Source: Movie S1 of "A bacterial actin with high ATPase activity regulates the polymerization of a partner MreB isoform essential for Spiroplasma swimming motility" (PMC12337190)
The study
Spiroplasma is a wall-less helical bacterium with five isoforms of the bacterial actin MreB. The authors study one isoform from Spiroplasma eriocheiris, SpeMreB1, and its relation to another, SpeMreB5, using purified proteins and by expressing them in the minimal synthetic bacterium JCVI-syn3B.

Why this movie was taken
To compare living syn3B cells of three strains, one per panel. Left, "None": control cells carrying only the antibiotic selection marker. Middle: cells expressing SpeMreB5 and normal, untagged SpeMreB1. Right: cells expressing SpeMreB5 and SpeMreB1 E275R, a point mutant designed to prevent SpeMreB1 polymerization. Phase contrast, 100x objective, no fluorescent marker; cells appear dark on a grey background. They are near the glass surface of a tunnel slide in buffer with methylcellulose, floating cells having been washed out. Shown in real time, about 10 s (300 frames); clock at bottom left of the left panel. Scale bar 5 µm, right panel.

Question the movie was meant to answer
How do the shape and behaviour of the cells compare among the three strains?

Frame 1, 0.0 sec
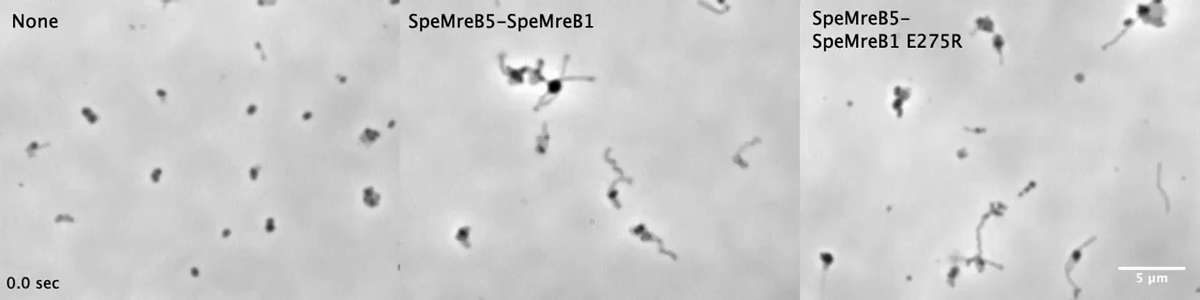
JCVI-syn3B is a minimal, mycoplasma-derived cell with no wall and no MreB of its own, so little opposes membrane tension and the cell tends to round up. Spiroplasma, also wall-less, keeps its helix with an internal cytoskeleton that includes MreBs, actin-family ATPases that can polymerize and bind membrane. It swims by switching helix handedness along the body. Earlier work showed that adding two Spiroplasma MreBs, SpeMreB5 and SpeMreB1 among them, can make syn3B helical and motile (PMC9710875). This experiment asks whether SpeMreB1 must itself polymerize to contribute, or whether SpeMreB5 filaments can do the work with a SpeMreB1 that should not assemble.

At the start, control cells are mostly small and round, single or in little clusters, with a few short projections. Cells with both normal MreBs have drawn out thin extensions, and in the close-up two bend in a zigzag, as a helix would in projection: one trails from a dense cluster of bodies, the other lies against a curved cell. The E275R cells also form long extensions, so elongation evidently survives the mutation; most look straighter or gently curved, though some are kinked. SpeMreB5 alone left syn3B unchanged in shape in earlier work (PMC9710875), so the mutant SpeMreB1 probably still acts with SpeMreB5 to support elongation. One frame cannot show whether any strain moves actively, so the comparison with Brownian jiggling comes next.

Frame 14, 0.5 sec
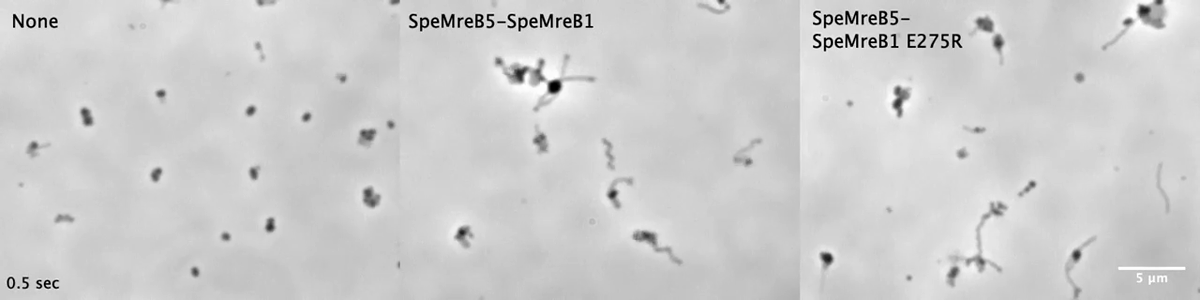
The zigzag cell with both normal MreBs is already passing a bend along its body as the movie opens, within fractions of a second, faster than growth could remodel it. The broad bend sits in the half farther from the curved cell at first, crosses mid-body by about 0.2 s, lies near the other end just before 0.3 s, then gives way to a straight, tight zigzag. Rotation of a rigid helix would not easily explain that. The cell meanwhile draws back roughly half a micrometre from the curved cell, opening a gap, so it was a neighbour lying against that cell rather than an extension of it.

The cell with the clustered rounded bodies flexes its tail while its bodies swing round, as expected if torque in the helix is balanced by counter-rotation of the load. The curved cell between them hardly moves, which argues against flow. MreB filaments are probably twisting the membrane, perhaps switching helix handedness, which this contrast cannot resolve.

Controls mostly jiggle or turn slightly, and E275R extensions keep their shapes: so far, elongation without comparable bending. Half a second is too short to rule out rare movements.

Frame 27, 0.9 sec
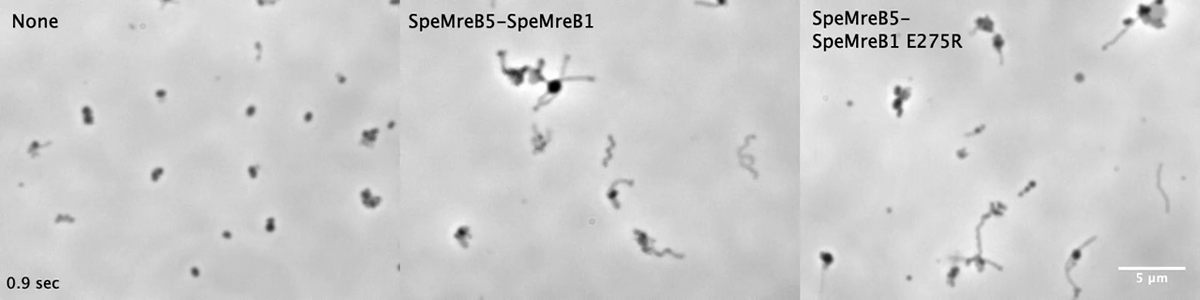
The cells with both normal MreBs keep deforming, but not all at once. In the cell with the clustered bodies, the tail's bends change in number and spacing while the bodies swing, briefly throw out a side projection, split apart and regroup. Such coupled changes fit torque passing between helix and load, although the bodies may also carry filaments of their own. At the far side of this strain, another thin cell unfolds from a hook into a long, wavy loop.

The zigzag cell now mostly keeps its bends and slowly tilts, so its reshaping is intermittent; rigid turning or Brownian rocking could explain this phase. None of these cells travels far, so force is not yet becoming obvious swimming.

In the E275R strain, the isolated thin cell keeps its gentle curve, but it does not even jiggle, so it is probably stuck along the glass and says little about force. Better tests are a short cell that merely pivots and one arm of the large branched cell, which swings and bows gently, as thermal motion could make a flexible rod do, without any zigzag. Slenderness alone therefore does not seem to produce the writhing; polymerization-competent SpeMreB1 is probably needed. Controls still only jiggle.

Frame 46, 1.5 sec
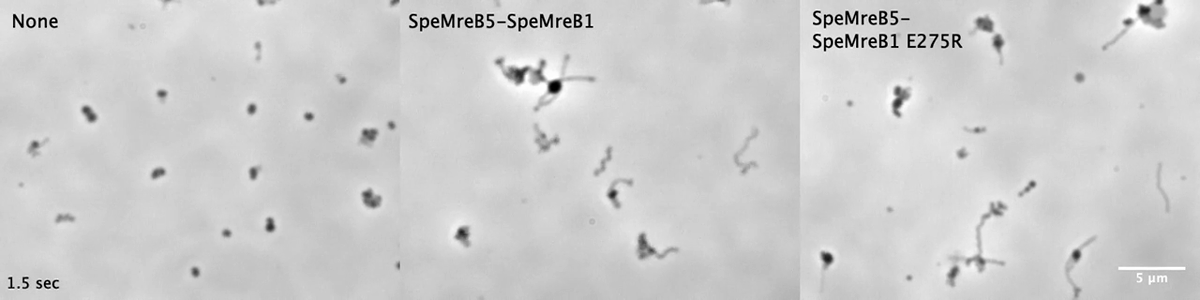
The zigzag cell in the strain with both normal MreBs runs a bend along its body, the clearest sign yet of active helix switching. It is regular until about 1.0 s; then the end nearer the curved cell hooks over. By 1.2 s the bend lies farther along, by 1.3 s it nears the opposite end, and by 1.4 s the body is a straight zigzag again. The bend thus crosses some 2.7 µm at about 7 µm/s, somewhat slower than the roughly 11 µm/s of kinks in another mycoplasma carrying Spiroplasma MreBs and fibril (PMC9663586).

In Spiroplasma, a travelling kink marks the boundary between opposite handednesses and pushes the cell toward the end where it started. This cell likewise finishes slightly less than a micrometre toward that end, although one step could include drift. MreB filaments probably propagate the switch, but handedness remains unresolved here.

The clustered bodies again throw out projections and swing round as their tail re-bends. The looped cell opens out and shows two short arms meeting its long body at a three-way junction. It is probably branched, perhaps from incomplete division, as in that mycoplasma. The short E275R cell only pivots, which tentatively supports a need for SpeMreB1 polymerization. Controls just turn or jiggle.

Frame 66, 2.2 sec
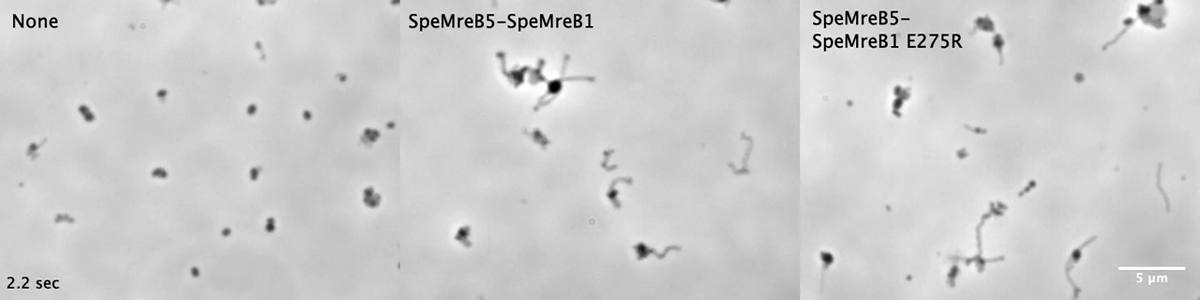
The zigzag cell with both normal MreBs starts a second full bending cycle, which makes an internally driven switch more likely than a chance contortion. It holds a regular zigzag, tilting only slightly, until about 1.8 s. By 1.9 s the end nearer the curved cell hooks over, as it did roughly 0.9 s earlier, and by 2.2 s much of the body is thrown into a broad bend. Filaments at that end probably initiate each of these changes, though two cycles do not establish a rhythm. The cell barely shifts during the quiet phase, so steady drift is a poor explanation for its earlier step.

Activity differs between neighbours. The cluster nearest the zigzag cell swings a side arm out, in and out again before compacting; rotation may be bringing the arm in and out of view. The bodies with the wavy tail separate and regroup, and the looped cell refolds. The curved cell stays still, so expressing both proteins does not guarantee movement, though it may simply be stuck to the glass.

E275R extensions keep their shapes and controls only jiggle.

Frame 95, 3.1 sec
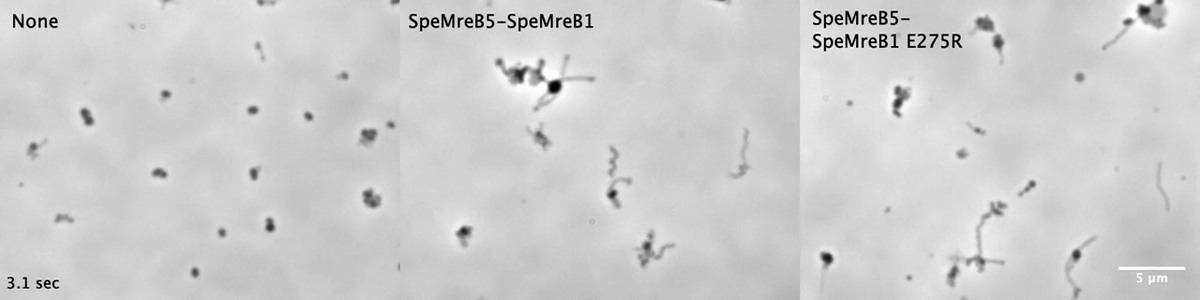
The zigzag cell with both normal MreBs finishes its second full bending cycle, but its third bend probably turns back before crossing. The second reaches the end farther from the curved cell by 2.3 s and is gone by 2.5 s, leaving a tight zigzag that holds until about 2.7 s. At 2.8 s the end nearer the curved cell hooks again. The bend spreads only to about mid-body by 3.0 s, then sits back at its starting end before the zigzag straightens at 3.1 s, although tilting could hide a fuller passage. The onsets, near 1.0, 1.9 and 2.8 s, suggest a rough rhythm, with MreB filaments probably re-initiating at the same end.

Neither cycle moves the cell measurably toward that end. Its tip already lies a fraction of a micrometre from the curved neighbour, which may block it, and a bend that turns back would give little thrust.

The clustered bodies spread and regroup while their tail stays wavy, consistent with rotation, and the looped cell straightens and refolds. E275R extensions still hold their shapes apart from passive-looking pivoting, and controls jiggle.

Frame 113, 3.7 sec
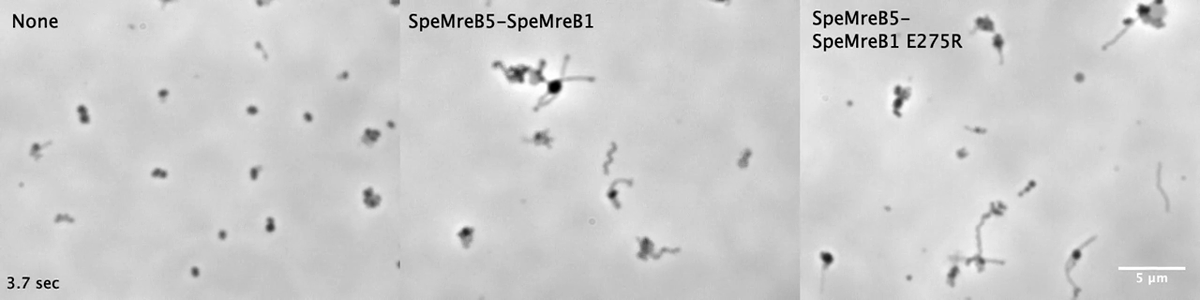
The zigzag cell with both normal MreBs reshapes again almost at once, and this time the bend seems to run the other way. By 3.2 s the end farther from the curved cell has hooked over; the body is a compact S at 3.3 s, the bend sits at the nearer end at 3.4 to 3.5 s, and the zigzag is back by 3.6 s. This weakens my earlier suggestion of a rough rhythm with re-initiation at one end: switching can probably start at either end, although a start between frames could be missed. Opposing switches would tend to cancel thrust, which may help explain why the cell makes little net progress.

The looped cell folds from a long, straight form into a compact knot, perhaps partly by tilting out of focus. The clustered bodies gather from a row into a tight mass as their tail re-bends.

The curved neighbour stays still, E275R extensions keep their shapes while a short cell pivots, and controls jiggle.

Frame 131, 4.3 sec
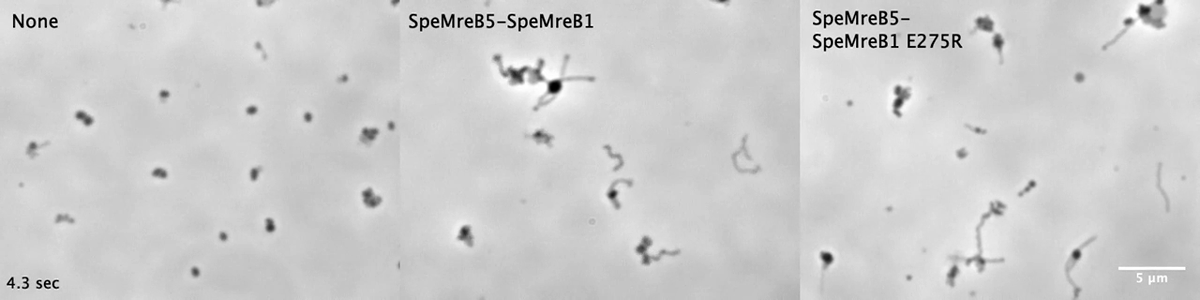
The zigzag cell with both normal MreBs switches again from the end farther from the curved cell, which supports the idea that either end can start a switch. It holds a regular zigzag until about 3.8 s. Its far end hooks over by 3.9 s, the body is a compact S by 4.1 to 4.2 s, and by 4.3 s it leans the opposite way. The bend probably runs toward the curved cell. The cell turns and also begins to draw away from the curved cell, again toward the end where the bend began.

The looped cell unwinds from its knot into a wide, open loop in about half a second. Its length was therefore folded or tilted out of view, not retracted. The clustered bodies spread, gather and end as three distinct lobes, while crests and troughs swap places along their tail. That fits a helix turning on its axis against the load, without needing a handedness switch each time.

The curved neighbour stays still. In the E275R strain, the loose arm of the branched cell bows slightly but forms no zigzag. A control doublet turns without bending, as thermal motion would do.

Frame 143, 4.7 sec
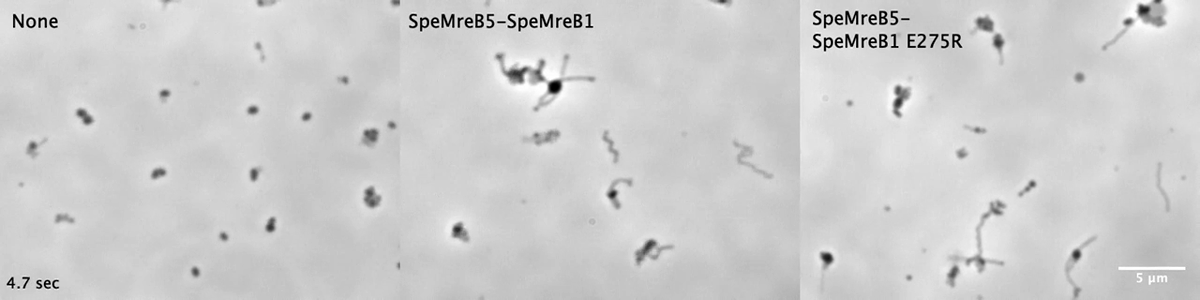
Activity in the strain with both normal MreBs now shows best in a cluster of bodies, which keeps deforming while the zigzag cell rests. Between about 4.5 and 4.6 s the cluster between the large aggregate and the zigzag cell throws out an arm of roughly a micrometre, and by 4.7 s the arm has drawn back in. Growth could not do this in a tenth of a second. A folded helical segment probably unbends, or turns up from the viewing axis; MreB filaments twisting the membrane could drive either. The smaller cluster farther away also briefly shows a side projection, then compacts.

The looped cell again shows its branching: its long body stays nearly straight while its two short arms and the adjoining stretch curl tightly at the junction. Bending is therefore local, as switching confined to one stretch would produce. The zigzag cell finishes its bend by about 4.5 s and then holds its regular shape, so its activity remains intermittent.

E275R extensions keep their curves and controls only jiggle.

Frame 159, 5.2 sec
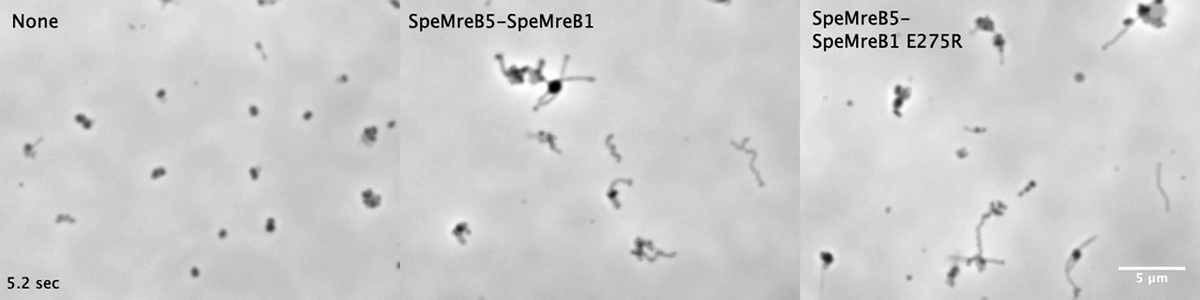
The cluster between the large aggregate and the zigzag cell, in the strain with both normal MreBs, probably rotates. Its arm reaches out at about 5.0 s, angles to one side by 5.1 s, nearly vanishes into a compact spot, then reappears on the opposite side by 5.2 s. An off-axis arm turning through the viewing direction would look like this, although bending could contribute.

The clustered bodies put out a thin, wavy side arm at 4.8 to 4.9 s, compact by 5.0 s, then reopen into an irregular ring of lobes. The arm resembles a helical cell, so these bodies are probably not just passive load for the tail, as I first treated them; they seem to include folded, active helical segments.

The zigzag cell rests until about 5.1 s, then hooks at the end farther from the curved cell, again probably starting a switch there. The looped cell keeps refolding.

E275R extensions keep their shapes and controls only jiggle, so rapid shape change remains confined to cells with polymerization-competent SpeMreB1.

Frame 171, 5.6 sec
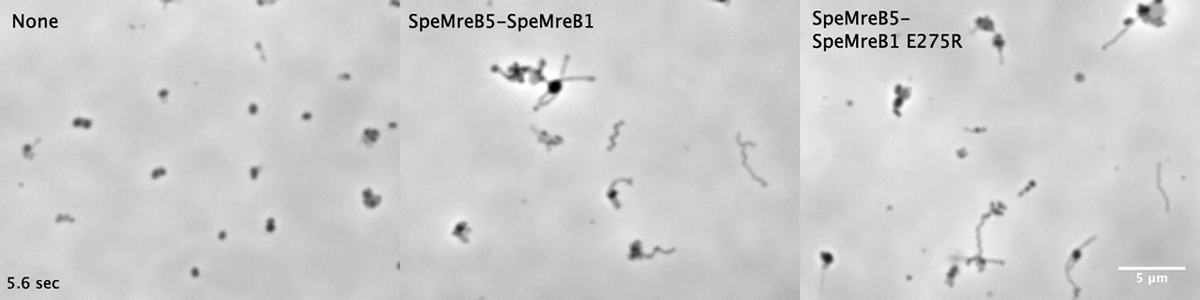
The zigzag cell, with both normal MreBs, gives the best evidence yet that the end where a switch starts sets the direction of the step. Its bend starts at the end farther from the curved cell, sits at mid-body by 5.3 to 5.4 s, nears the opposite end by 5.5 s, and leaves a straight zigzag by 5.6 s. While the bend passes, the cell shifts about 0.9 µm away from the curved cell, toward the end where the bend began. This is the third switch in a row from that end, and the cell now lies about 1.9 µm farther from the curved cell than at 3.1 s. The first full cycle started at the other end and stepped the other way. Opposite drifts could mimic this, but the curved neighbour does not move. Spiroplasma itself sometimes reverses kink travel and so reverses its swimming (PMC8432965); this cell may do the same, at the cost of net progress.

The clustered bodies collapse from an open ring into a tight mass by 5.4 s while their tail stays wavy, so folded helical segments probably rewind. The cluster near the large aggregate folds its arm into a loop.

E275R extensions largely keep their shapes, and controls only turn or jiggle.

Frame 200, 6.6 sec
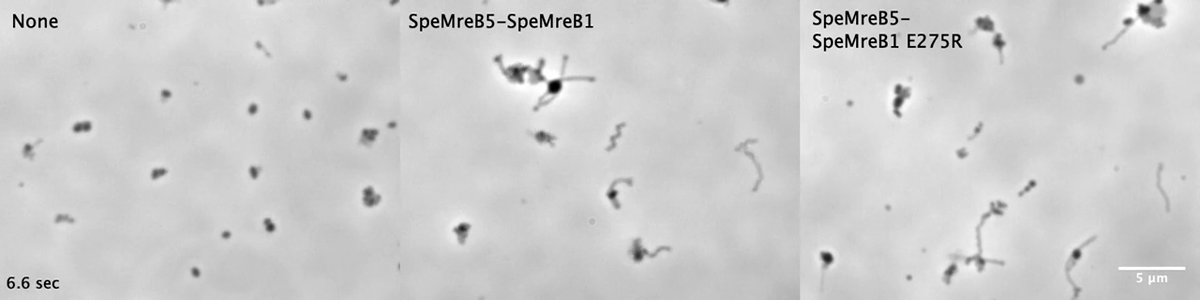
The zigzag cell with both normal MreBs pauses for about a second, its longest clear rest so far, keeping a regular helix-like shape and barely moving. This strengthens the link between its earlier steps and its bending cycles, since steady drift would have carried it along during the pause. Its MreB filaments can evidently hold one stable shape between switches. The neighbours stay active meanwhile, so each cell probably triggers its own changes.

The looped cell bends sharply beside its three-way junction by 5.8 s, becomes an S and is nearly straight again by 6.1 s, then bows into a broad arc by 6.6 s. Its bends may start at the junction and run toward the free end, though their path is not clear. The cluster near the large aggregate extends its arm at 5.8 s, hooks it back and compacts. The clustered bodies spread, gather and throw out projections on different sides as their tail re-bends, consistent with rotation plus bending.

In the E275R strain, the short cell pivots about a fixed body without bending and the curved cell keeps its shape. Controls only jiggle.

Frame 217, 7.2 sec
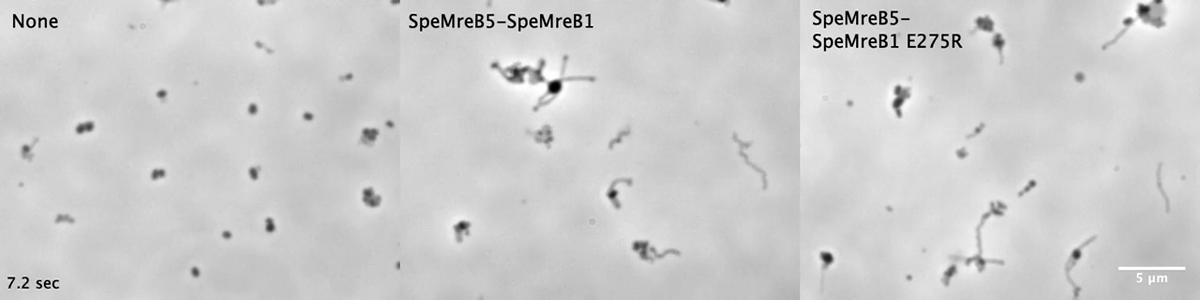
The zigzag cell with both normal MreBs ends its rest with another switch, completed in about half a second. It is a broad S by 6.7 s, with the wide bend in the half farther from the curved cell; by 6.9 to 7.0 s the bend lies in the nearer half while the far half has regained tight turns, and by 7.1 s the body is a straight zigzag. Turns re-forming behind the bend are what a travelling boundary between handednesses would leave. This is the fourth switch running from the far end, but the cell hardly advances. Its far end blurs as the bend finishes, so it has tilted along the viewing axis, and a push in that direction would not show. The link between starting end and step direction is therefore neither supported nor refuted here.

The cluster near the large aggregate loosens from a compact mass into an open array of small lobes, probably folded helical turns. The looped cell bends beside its junction and then draws out nearly straight. The tailed bodies compact, then spread.

The curved neighbour stays still, E275R extensions keep their shapes, and controls only jiggle.

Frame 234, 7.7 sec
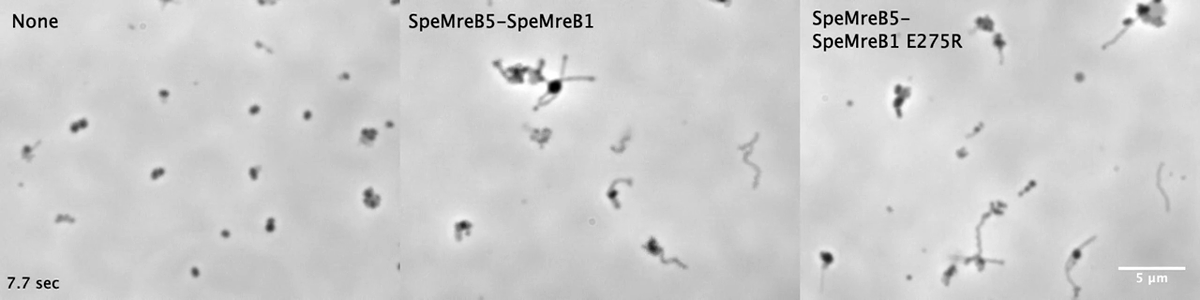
The zigzag cell with both normal MreBs holds one regular shape, with its far end tilted out of focus, until about 7.6 s, then hooks over at the end nearer the curved cell by 7.7 s. Its previous switch seemed to start at the opposite end, so either end can still initiate, probably as local MreB filaments change the twist of the membrane.

The looped cell bends without losing material. Its long body is nearly straight at first, turns a sharp corner beside the three-way junction by 7.4 to 7.5 s, and by 7.7 s is a smooth S, with the broadest curve nearer the free end. A bend running from the junction toward the free end could do this, though its path is not clear.

The clustered bodies pack into a dense mass, briefly put out a projection at 7.5 s, then compact again with more of the wavy tail exposed. Folded helical segments probably rewind or rotate there.

The curved neighbour stays still, E275R extensions keep their shapes, and controls only jiggle or turn.

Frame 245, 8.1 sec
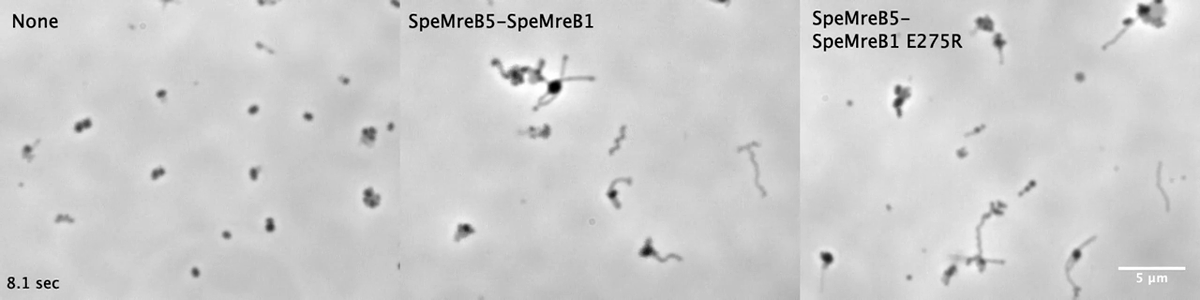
The zigzag cell with both normal MreBs completes the switch it began at the end nearer the curved cell. The hook broadens into a bend over much of the body by 7.8 s. At 7.9 s only about half the cell is sharp, already with tight turns, while the far part is blurred, so the bend probably swings that part up out of focus. By 8.0 s almost the whole body is a regular zigzag again, back in focus. Its temporary shortening is therefore at least partly tilting, not contraction. It shows little net advance, but because it started tilted, a step partly along the viewing axis could be missed.

The looped cell straightens most of its body by 7.9 s, with its two short arms spread across the end at the junction. The cluster near the large aggregate extends its arm at 7.9 s and curls it into a lobe by 8.0 s, probably by coiling a helical segment. The tailed bodies put out projections in changing directions.

E275R extensions keep their shapes and controls only jiggle.

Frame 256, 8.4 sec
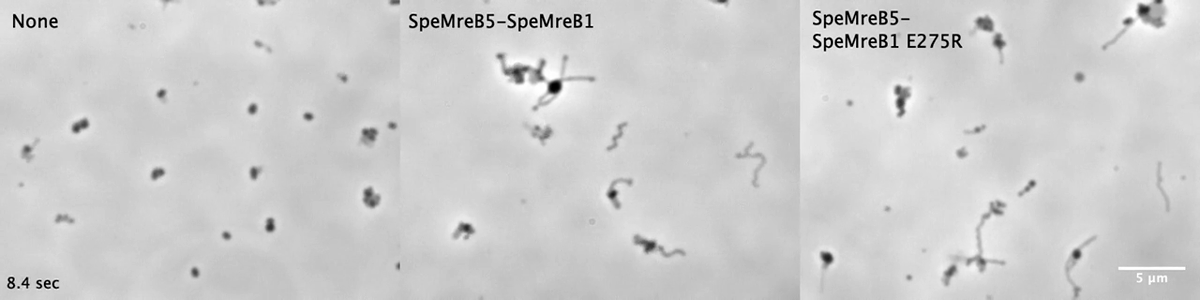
The tailed bodies, in the strain with both normal MreBs, uncoil a helical segment and take it back within about 0.3 s. The dense mass loosens by 8.2 s, with a small loop on the side away from the tail. By 8.3 s a thin, wavy arm reaches out there, roughly in line with the tail, then hooks and thickens into a short stub by 8.4 s. Loop, arm and hook in succession suggest unfolding and recoiling, probably by MreB filaments changing the membrane's twist, although rotation may contribute. This supports the view that the bodies contain active folded helix.

The cluster near the large aggregate similarly puts out an arm at 8.2 to 8.3 s and draws it back. The looped cell's nearly straight body turns a corner beside its three-way junction while the two short arms swing there, so bending again appears first near the junction.

The zigzag cell rests with its helix-like shape intact, and the curved neighbour stays still. E275R extensions keep their shapes and controls only jiggle.

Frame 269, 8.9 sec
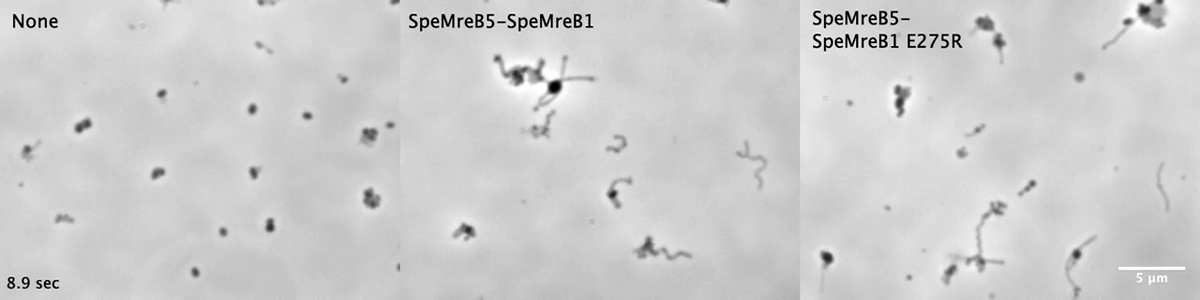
The zigzag cell with both normal MreBs begins another switch after about 0.7 s of rest, again from the end nearer the curved cell. That end curves into a hook just after 8.7 s. By 8.8 s the cell is foreshortened, and by 8.9 s the bend sits near mid-body with small turns back in the part behind it. Turns re-forming behind a moving bend fit a boundary between handednesses driven by MreB filaments.

The tailed bodies pay out helix on both sides: by 8.7 s a thin, wavy arm emerges opposite the tail, while the tail reaches roughly half a micrometre farther. The arm folds back by 8.8 s but the tail stays extended, so helix was probably stored in the mass.

The cluster near the large aggregate points its arm toward it, swings it aside, compacts and extends it that way again within about 0.4 s, consistent with rotation or repeated bending.

E275R extensions keep their shapes and controls only jiggle.

